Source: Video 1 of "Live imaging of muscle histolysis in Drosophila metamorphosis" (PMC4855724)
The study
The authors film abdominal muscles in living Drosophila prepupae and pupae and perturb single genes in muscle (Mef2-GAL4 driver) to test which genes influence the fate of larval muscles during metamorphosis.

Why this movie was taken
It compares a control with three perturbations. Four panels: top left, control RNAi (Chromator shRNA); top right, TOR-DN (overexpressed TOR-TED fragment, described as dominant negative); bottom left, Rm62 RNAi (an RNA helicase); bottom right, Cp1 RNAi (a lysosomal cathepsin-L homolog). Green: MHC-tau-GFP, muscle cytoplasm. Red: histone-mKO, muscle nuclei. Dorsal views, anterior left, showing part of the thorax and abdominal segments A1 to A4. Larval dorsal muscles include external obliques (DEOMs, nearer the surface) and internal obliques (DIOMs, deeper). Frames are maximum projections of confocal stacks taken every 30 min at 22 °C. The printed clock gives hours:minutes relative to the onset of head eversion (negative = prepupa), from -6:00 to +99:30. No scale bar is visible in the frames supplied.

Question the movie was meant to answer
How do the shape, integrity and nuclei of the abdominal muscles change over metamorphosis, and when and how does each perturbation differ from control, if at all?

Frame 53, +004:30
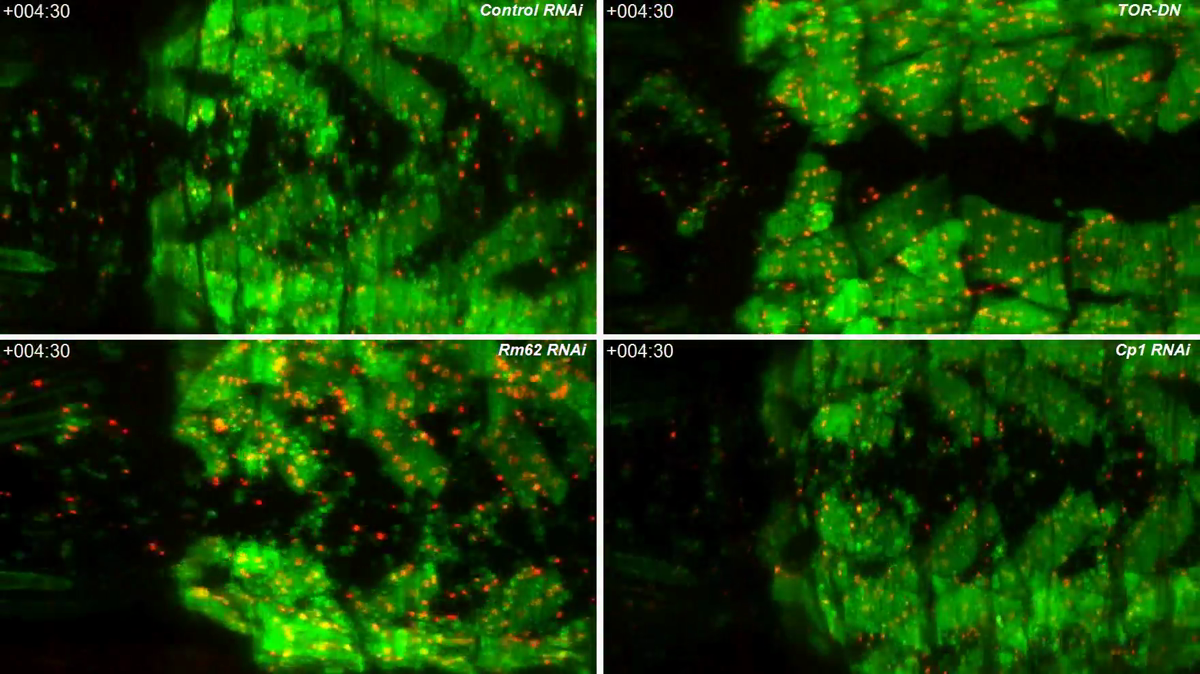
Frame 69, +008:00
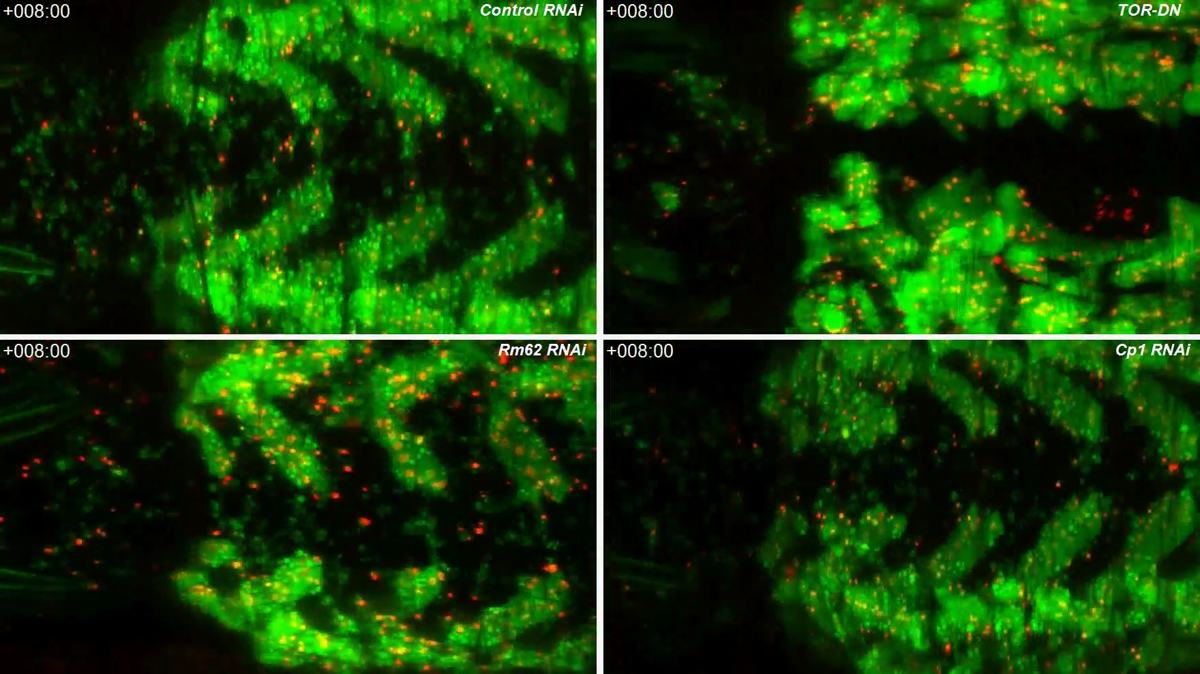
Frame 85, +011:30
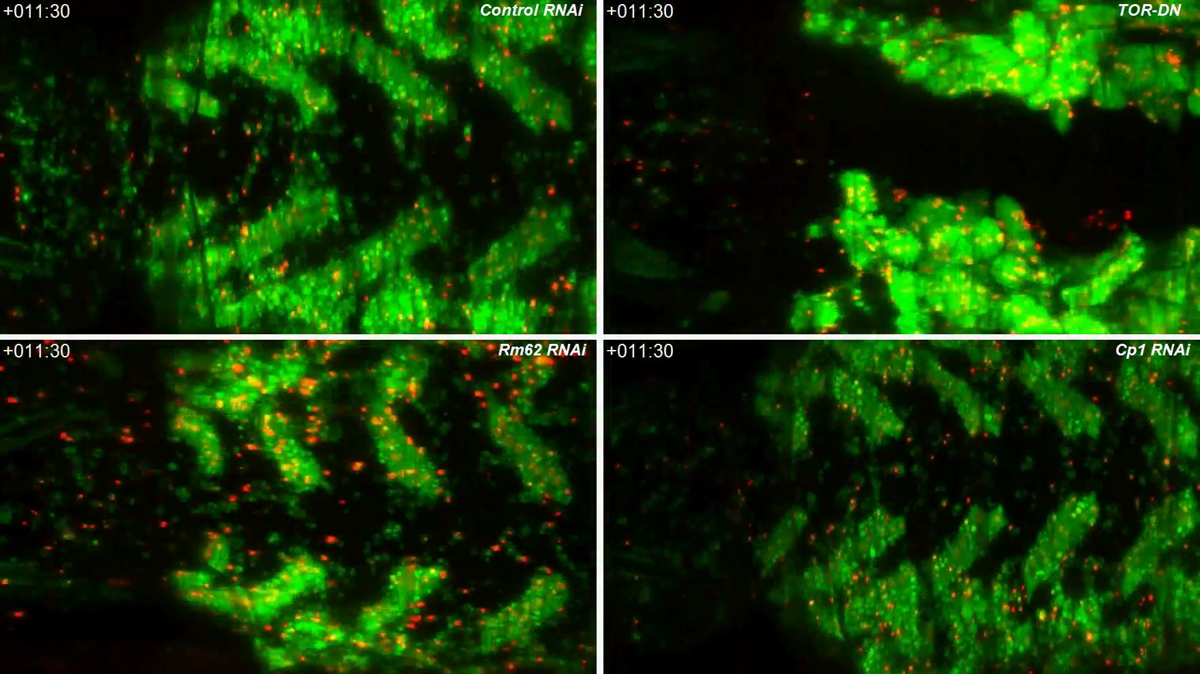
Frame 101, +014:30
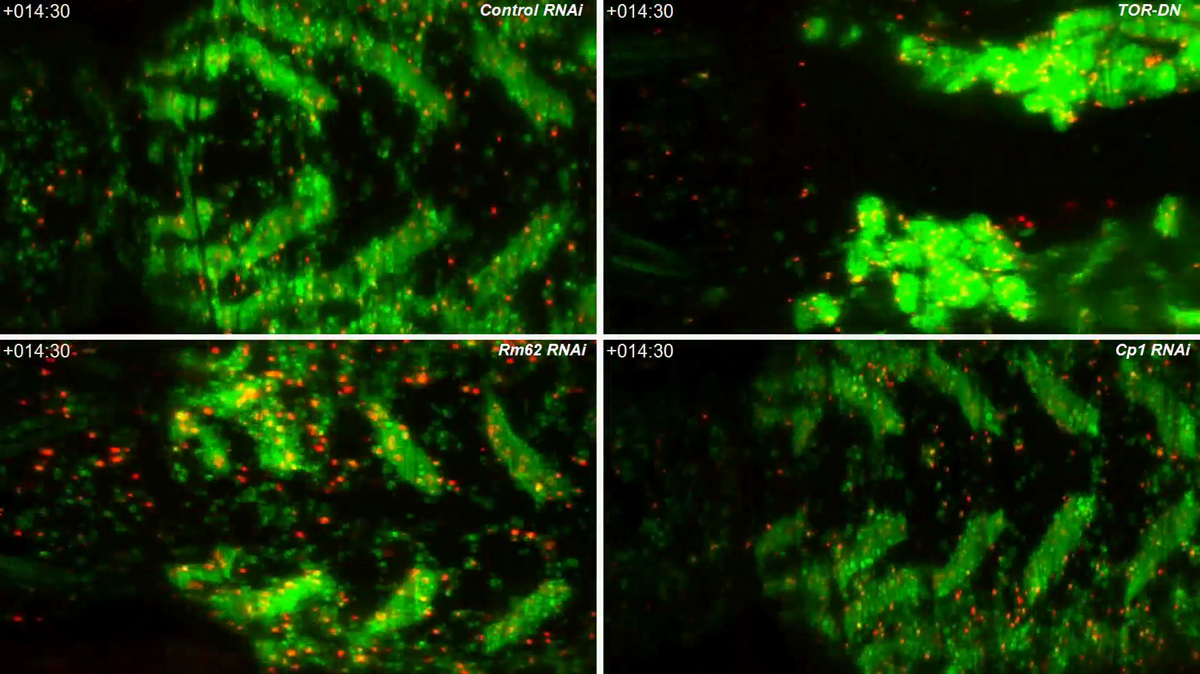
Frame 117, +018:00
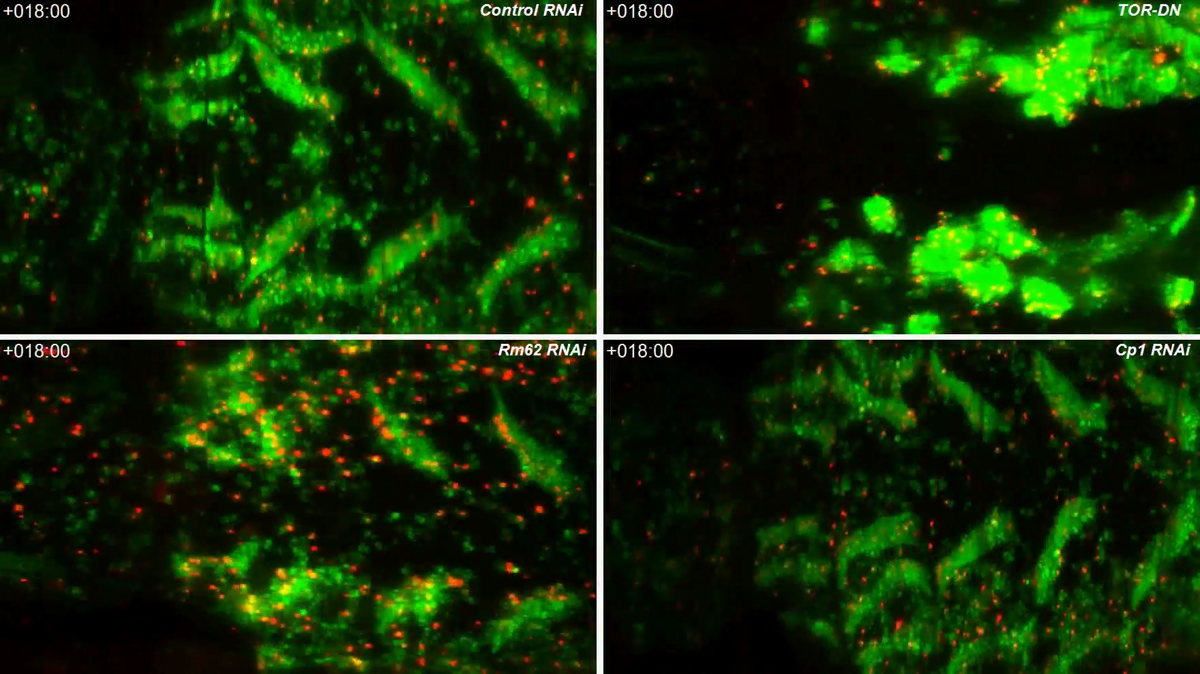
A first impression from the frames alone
Retraction and rounding precede fragmentation by hours. TOR-DN blocks are still broad at +4:30. They pull into smooth lumps by +8:00 to +11:30 and shed little abdominal debris until they separate into rounded bodies by +17:30 to +18:00. In control and Rm62, fragments appear by +2:30 to +4:30 as the external layer breaks up. Detachment may therefore be separable from dismantling of the fibre. TOR normally restrains autophagy (established knowledge), so slow early dismantling is not the simplest expectation if the construct inhibits TOR.

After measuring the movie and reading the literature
Doomed fly muscles clump before breaking up late
In one filmed pupa making a fragment of the TOR protein in its muscles, larval belly muscles that should crumble at pupation stayed whole for about five hours, then shrank into dense clumps before breaking into large pieces, as the authors already reported; in the same pupa, and in none of the seven other filmed panels, the abdomen kept sliding backwards for about six hours.

What could not be tested comes first. The film has no marker for muscle attachment, caspases, autophagy or TOR activity, and only one TOR-DN animal. Detachment and mechanism are therefore inference.

At the prepupal-to-pupal transition the external dorsal muscles die and the internal ones normally survive. In the control, Rm62 and Cp1 panels the external layer is in debris within hours of head eversion. In the single TOR-DN pupa whole rectangular blocks remain at +4:30, and small debris stays near its pre-eversion level: 1.9-6.1 objects per unit area against 7.1-15.2 in the other three panels. From about +5:30 the blocks bulge, shrink and brighten, anterior first, becoming dense masses by +11 to +14 h and separate bodies by +16:30 to +24 h. The first reader described this correctly in outline.

Three things narrow the reading. First, part of the early 'pulling' is the abdomen sliding backwards: 151 px in ten steps from +1:00 to +5:30, while 0 of 7 other panels moved more than 1 px per step after +2:00. Second, local retraction is clear only later and abrupt on 1 of 2 sides: the edge jumped 50 px between +10:30 and +11:00. Some anterior pieces had already separated by +8 to +10 h, and the midline gap narrowed before it widened, so retraction before fragmentation is a tendency, not a rule. Third, early control debris is mainly external muscle that started dying before eversion, while the TOR-DN lumps contain external and internal muscle together.

The paper reports the core: 89.6 % of 48 external muscles in 8 pupae intact at +4 h, both layers condensing from +5 h, then unusually large fragments. It also makes the reader's point about TOR: TOR RNAi killed 10 of 78 internal muscles against 54 of 54 with the fragment, so the construct does not act like simple TOR loss, and an overexpression artefact is possible. Detachment without fragmentation is better shown by AMPK-alpha RNAi in the same paper.

The slow shift was not mentioned in the passages I read. It is unlikely to be the main cause of delayed death, because in Atrophin RNAi external muscles persist without it. It rests on one animal. Fig. 1g was not opened because the calls were spent. Verdict: a real observation, mostly published; an ordering claim only partly supported; one small loose end, which measuring the shift in the authors' other TOR-DN pupae would settle.

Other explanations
1. Slow or weak head eversion mis-stages the animal. For: 151 px of shift after +0:30 in TOR-DN, 0 of 7 other panels. Against: Atro RNAi delays DEOM1 death without a slow shift; thoracic muscle is in fragments by +3:00 to +5:00; the delay was counted in 8 pupae. As main cause 0.15; as contributor 0.35. Not tested: shift in the other TOR-DN pupae.
2. Lumps are contraction of still-attached fibres. For: segments shorten sharply at 0:00 and lumps still form blocks at +8:00. Against: free rounded bodies later and the +11:00 edge jump. About 0.5 for the +5:30 to +8:00 lumps, 0.2 for +11:00. Not tested: no attachment marker.
3. Toxic overexpression artefact, not TOR biology. For: TOR RNAi kills 10 of 78 DIOMs, mean +25.6 h, and the authors allow an artefact. About 0.5, untested by the movie.
4. Imaging artefact. Body shift inflates early retraction and edge thresholds drift in one control, but neither explains the debris contrast or the visible edge jump. 0.05.
5. Poor clearance or cutting by hemocytes leaves large pieces. About 0.15, untested.

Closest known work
Nearest: PMC4855724 (opened; the source). Same: delayed DEOM1 death, condensation from +5 h, large sarcolytes, departure from TOR loss of function; AMPK-alpha RNAi for detachment and rounding without sarcolytes. Left as new: the slow abdominal shift and the one-sided abrupt edge jump, each in one animal.
PMC6030163 (opened, passages): thin RNAi keeps DEOMs intact through DIAP1 and caspase; smaller, rounded muscles mark onset of normal DEOM1 histolysis, so rounding before loss is ordinary. Fixed tissue; no TOR-TED in the passages returned.
PMC4785973 (opened, passages): reduced TOR signalling increases atrophy of persistent muscles; control DIOMs shorten to 53 % from -3 to +3 h. No TOR-TED in the passages returned.
PMC12393715 (opened, passages): hemocytes break muscle into sarcolytes; no TOR in the passages returned.
PMC8331185 (not opened; abstract): pupal muscle activity in ecdysis.

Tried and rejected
Edge threshold in a check returned 0 throughout and was replaced. Column-edge position alone was rejected as proof of body motion because it drifts in one control with no patch motion. Patch correlation near eversion is unreliable (r often below 0.35) and was not used. The AMPK-alpha movie starts at +1:00, so it tests the shift only after that. The midline gap (72 px at +3, 58 at +7.6, 120 at +14) narrows before it widens, which does not fit steady retraction, and mixes shape with sideways motion. Component sizes merge tissue and did not independently confirm larger sarcolytes. Nuclei left behind retracting edges were seen but not counted. Searches on slow eversion and TOR-TED gave no direct precedent but were few.

